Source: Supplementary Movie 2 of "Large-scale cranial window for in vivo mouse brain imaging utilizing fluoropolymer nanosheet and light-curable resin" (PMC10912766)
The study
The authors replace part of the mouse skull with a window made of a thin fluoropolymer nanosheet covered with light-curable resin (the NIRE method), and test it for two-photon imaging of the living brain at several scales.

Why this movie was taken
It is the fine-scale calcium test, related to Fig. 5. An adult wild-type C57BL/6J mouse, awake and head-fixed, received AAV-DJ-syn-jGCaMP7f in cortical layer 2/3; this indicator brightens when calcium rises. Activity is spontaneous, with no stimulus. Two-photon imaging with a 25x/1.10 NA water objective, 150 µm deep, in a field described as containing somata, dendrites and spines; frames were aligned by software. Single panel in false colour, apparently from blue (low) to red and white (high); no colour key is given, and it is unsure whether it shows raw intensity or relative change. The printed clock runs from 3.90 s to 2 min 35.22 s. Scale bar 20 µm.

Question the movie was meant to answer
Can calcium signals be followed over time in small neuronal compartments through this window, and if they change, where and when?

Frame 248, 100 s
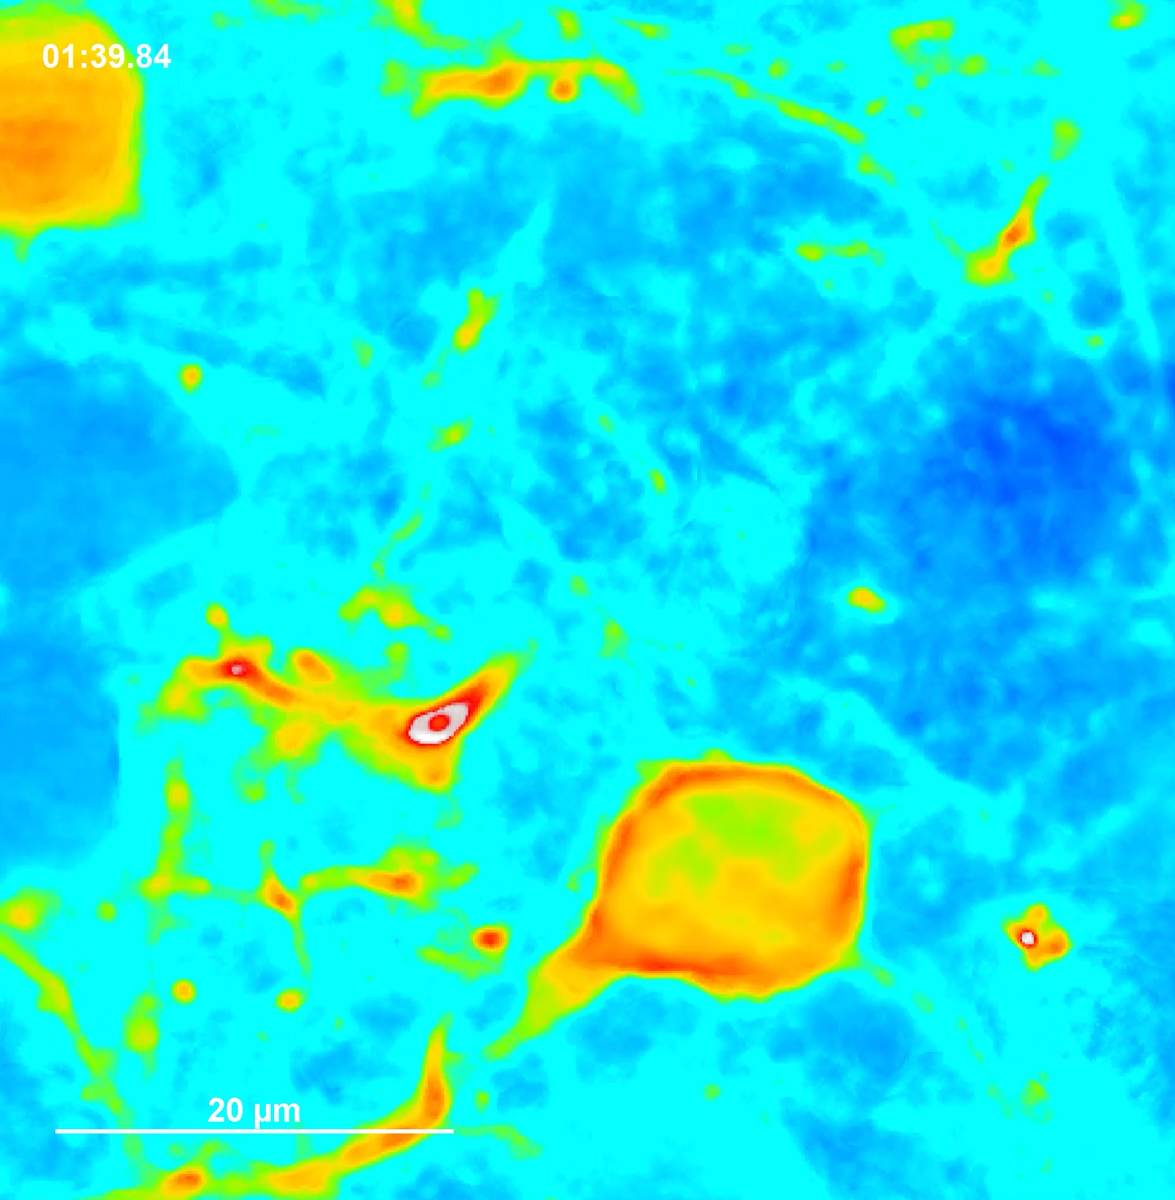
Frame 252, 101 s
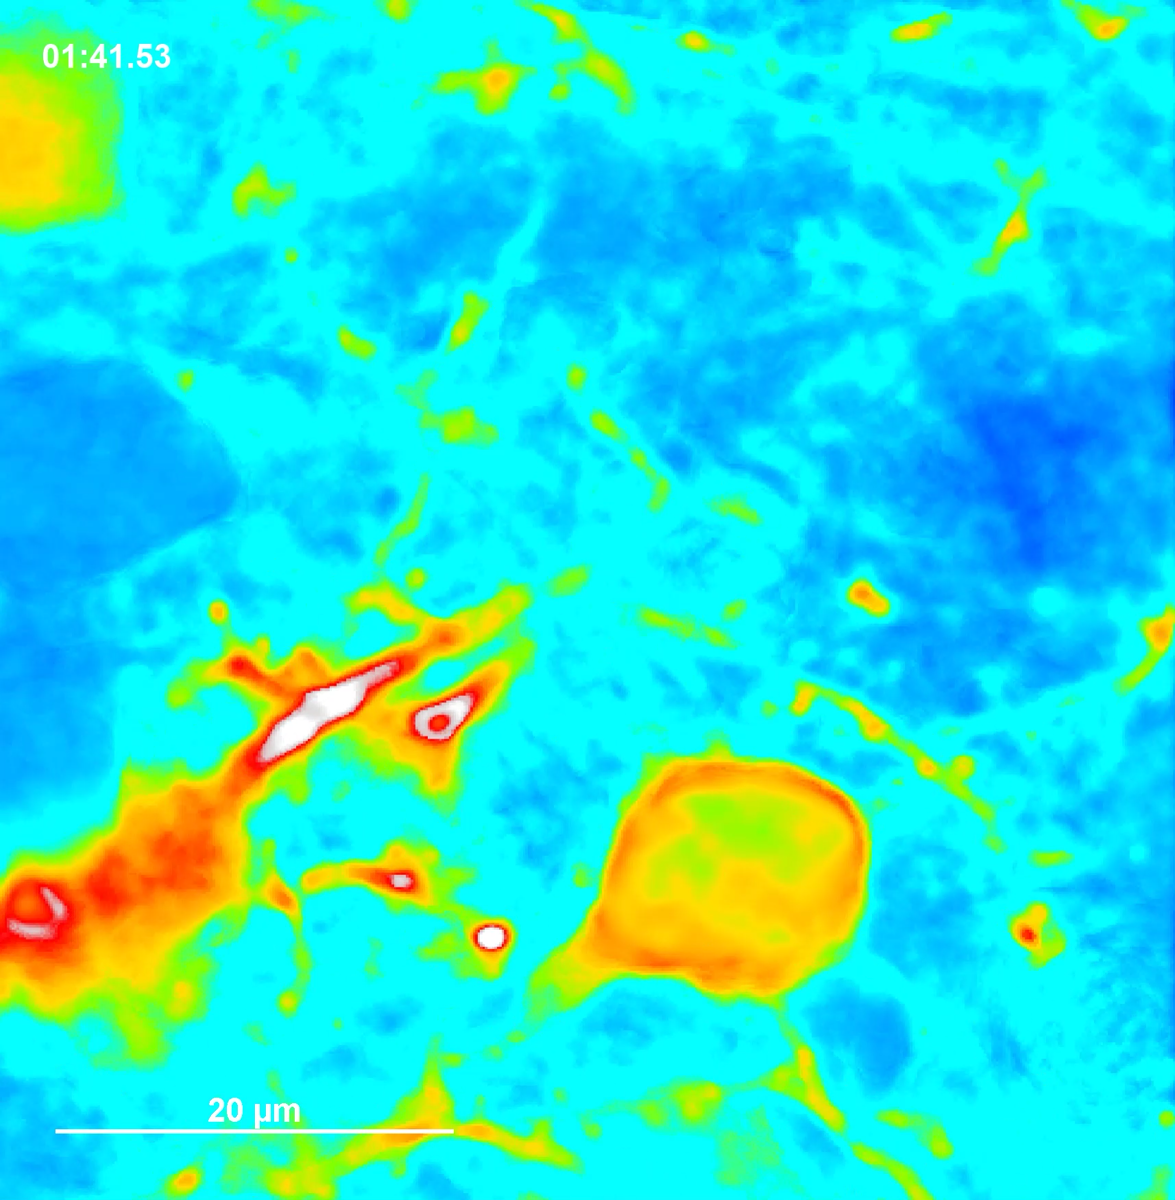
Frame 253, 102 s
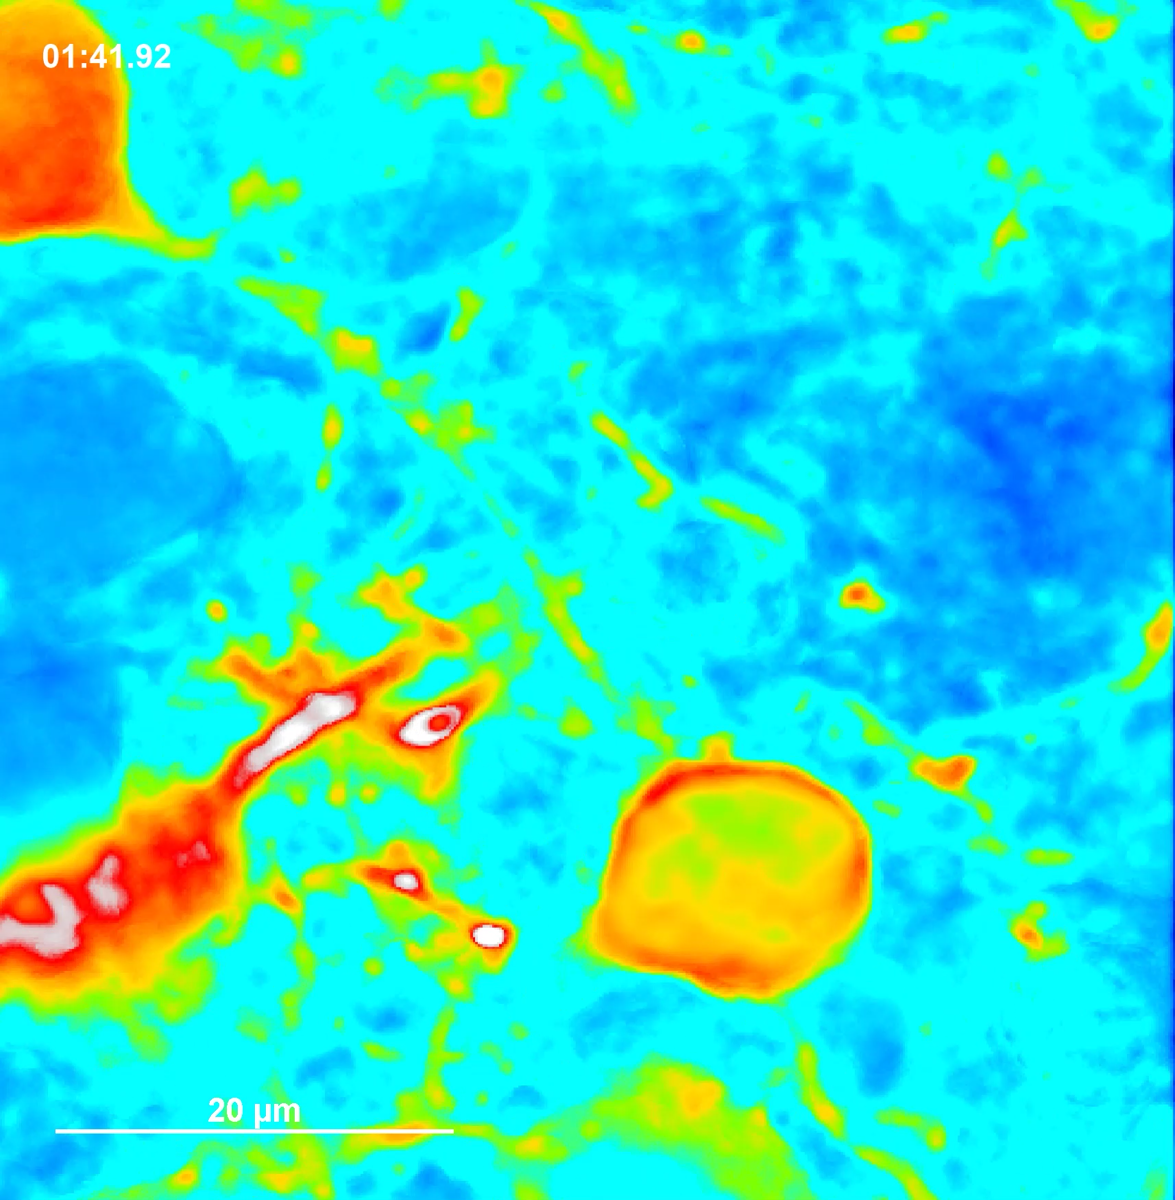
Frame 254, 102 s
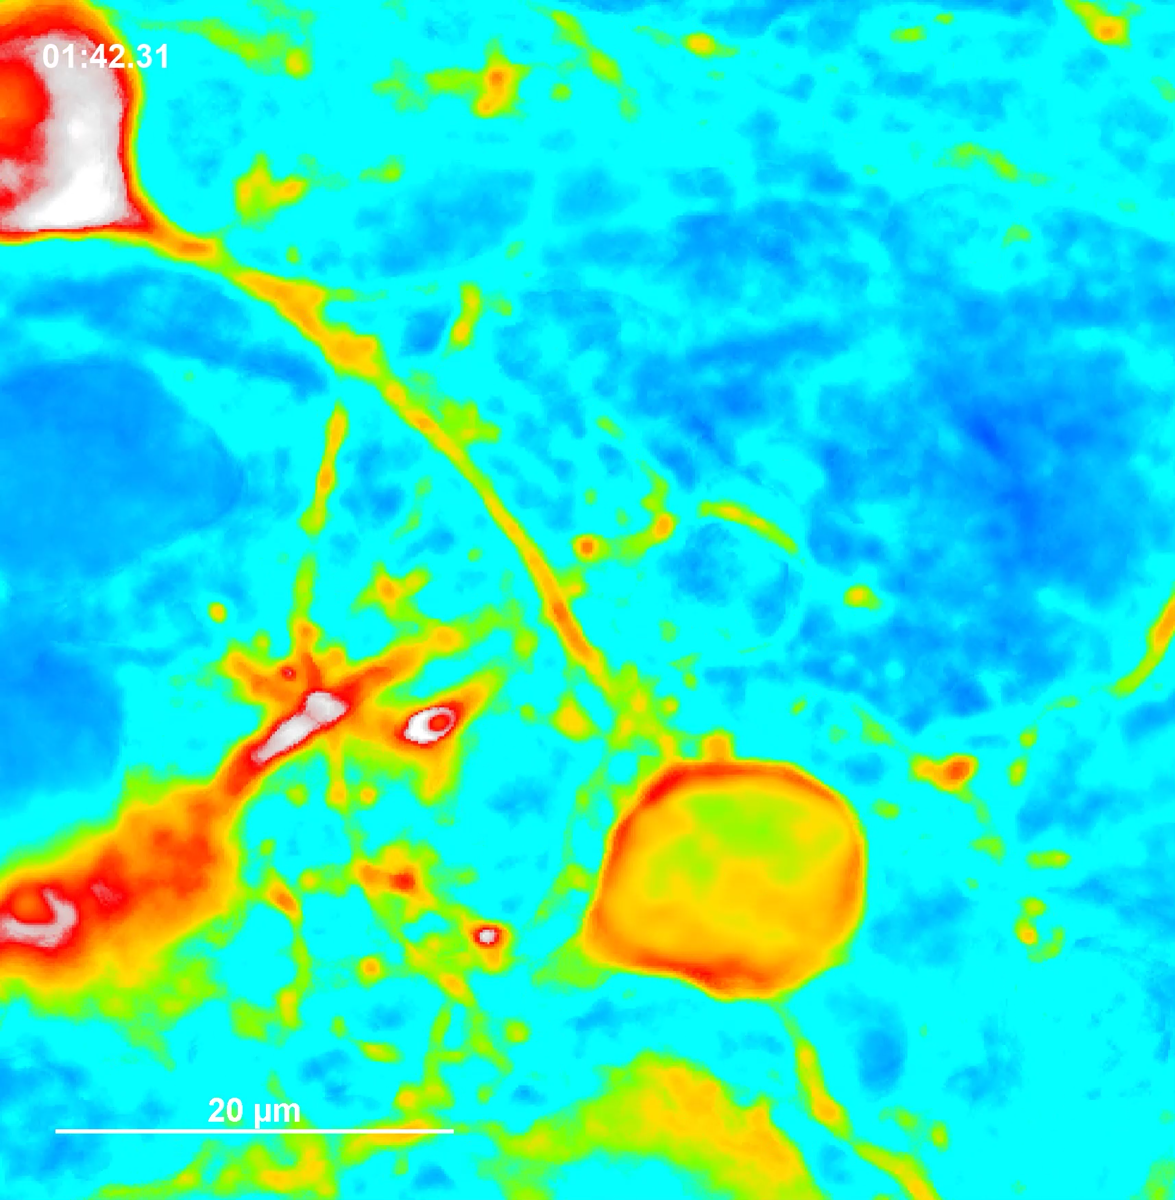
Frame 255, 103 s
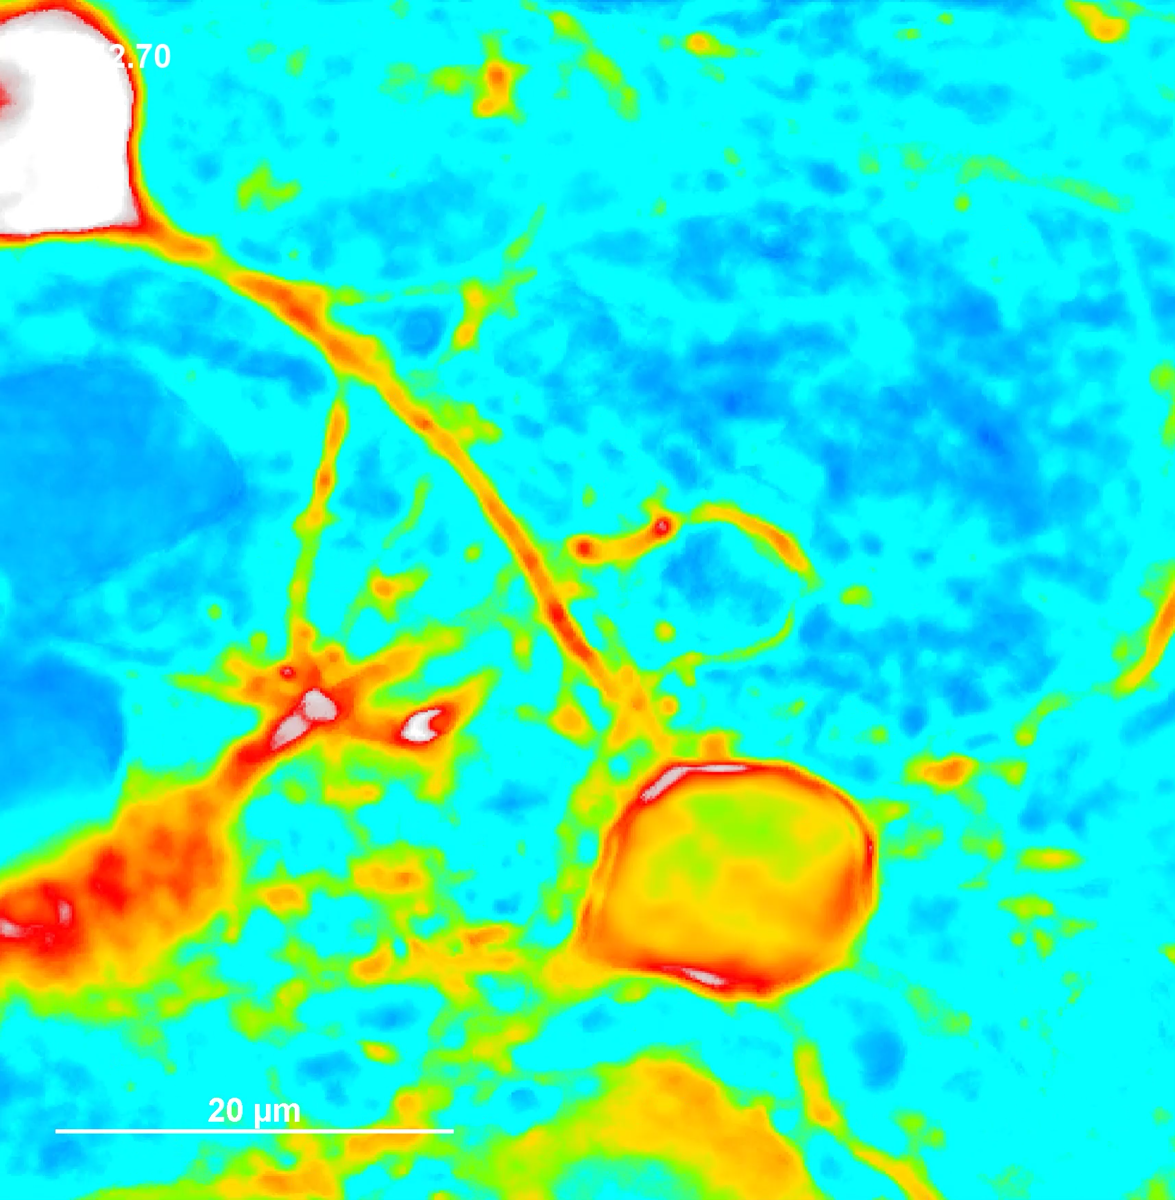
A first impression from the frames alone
Possible dendrite-first activation of the third neuron: its distal region is hot about 2 s before its soma. Seen: the branched stretch and compact spot are already strong at 99-100 s, with the third body still dark. At 101.5 s the thick process beside them is saturated while the body is only partly so, and the body peaks next. The same distal sites also light at 71 and 140 s without this soma. The notes gave the stretch to another cell because the spot persisted. An alternative is that part of it belongs to the third cell, and that local dendritic events usually fail to reach the soma but did so at 101 s. Established knowledge: cortical dendrites can generate local spikes, and bulky somata accumulate calcium more slowly than dendrites, which alone could give the 101 s order but not the 2 s lead. Ownership is unproven.

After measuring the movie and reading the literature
Early dendrite glow probably belongs to another neuron
In one burst, a spiny branch and a bright spot light up about 3 seconds before a nearby nerve cell body, but in 12 of 12 other branch events that body stayed below a tenth of its burst level and the process between them showed little, so the early glow is more likely a neighbouring neuron's than a dendrite igniting its own cell.

The deciding tests, tracing the branch in 3D and recording faster or electrically, cannot be made on this single-plane movie. What follows weighs ownership; it does not prove it.

What the first reader saw is real. In the one burst of the third cell, a spiny branch and a bright spot beside its thick process glow from frame 240 and are strong by 246-248, while the body is near rest. The branch leads the body by about 7.5 frames, or 3 s.

The thick process does not share that lead. Half-rise is 248.7 for the process and 248.2-250.1 for parts of the body, with peaks at 252 and 252-253. No ordered sweep runs along the cell. Faster filling of a thin compartment would explain the look of the 101.5 s frame; that mechanism is untested.

So the question is who owns the branch. It rises in 12 other events, with the spot each time. In 12 of 12 the third cell's body stays below 10% of its burst level, and so do the junction and upper process. In the 7 events without cell 1, trunk sites average about 1-4% of their burst level. The same measure finds the proximal dendrite of cell 1 responding in 8 of 8 somatic events. The recurrent footprint and the trunk-plus-body footprint are largely separate, and the branch core gains nothing when the trunk peaks. The plainest reading, about 75%, is a neurite of another neuron overlapping this one, with both recruited as the field becomes active.

Several measurements go the other way. The trunk is not strictly silent: small responses exceed noise at the thick process in 7 of 12 events, at the upper process in 6, at one trunk site in 8, and at the proximal body in 5. Sites beside the branch core stay brighter than branch activity predicts once the trunk fires, and the branch fades more slowly than in most isolated events. Late in the burst, and in the raw 107 s panel, the trunk looks forked toward the spot. Spilled light could do all this, but so could a true join. Failed local events in the third cell, followed by one success, remain possible at about 10-15%.

The paper reports spine transients, and I found no comparison with this soma. The nearest opened paper, Francioni 2019, warns that overlapping neurites mimic local dendritic signals and excluded them. Only another example is left as new. The other movies cannot test it. I score it low.

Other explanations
1. Local dendritic events in the third cell that usually fail to reach the soma (about 15%). For: fork-like shape, small above-noise trunk signals, sites beside the branch core brightening with the trunk. Against: two sites flanking the trunk would have to fire together in 12 of 12 events with the shared trunk at about 1-4% of its burst level in the 7 events free of cell 1; branch core gains nothing when the trunk fires. Untested: a join between branch and trunk.

2. Thin process filling faster than bulky soma; this concerns only the 101.5 s frame and is compatible with every account (about 70% for that part). For: body middle half-rise is about 1.4 frames after the process. Against: left edge of the body is not later. Mechanism untested; 1-2 frame order is not resolved.

3. Display or processing artefact (below 5%). Raw data are 12-bit and bright cells clip; no frozen frames; 12 repeats rule out a single glitch. The spot is clipped, so its burst amplitude is not usable.

4. Motion or focus shift (below 5%). The change of shape at 253-257 could include one; branch transients occur at fixed places with indicator-like decay. No activity-independent marker exists to test it.

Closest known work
Nearest opened: PMC6974354 (Francioni 2019, passages read). Same: awake mouse cortex, GCaMP, dendrite versus soma. Differs: layer 5, GCaMP6s, reconstructed sparse neurons. They find few distal events absent from the proximal compartment, warn that neurites of other labelled cells produce apparent local signals, and excluded overlapping ROIs. What is left as new here: nothing but another example, in layer 2/3 with jGCaMP7f, of the overlap they warn of.

PMC8815790 (TUnCaT, passages read). Same: false transients from neighbouring or axially adjacent neurites. Differs: a trace-unmixing method.

PMC5686812 (passages read). Same: layer 2/3 somas, dendrites and spines in awake mouse cortex. Differs: Alzheimer model; somas and dendrites imaged at separate depths.

PMC10153397 and PMC6879601 (abstracts only): CA3 compartments; V1 dendrite ablation. Not compared further.

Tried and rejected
- Distal-to-soma sweep along the trunk: half-rise times show no order. Cell 1 control: soma and proximal process at 253.2-253.7; its faint distal ROIs were too contaminated to use.
- Strict silence of the third cell in branch events: not upheld everywhere. Small above-noise responses at several trunk sites and averaged p of 0.003 or less at thick process, upper process, junction and proximal body, p = 0.05 at body edge; body middle p = 0.30, body left p = 0.10. I now say "little", not "silent".
- Blaming cell 1 for the thick-process signal: it explains the two largest responses (175, 199), but frame 37 (26) came without cell 1.
- Predicting neighbours from the branch: the clipped spot overshoots; branchR, bridge and left link stay above prediction after 252 and count for the rival.
- Duplicated frames: none.

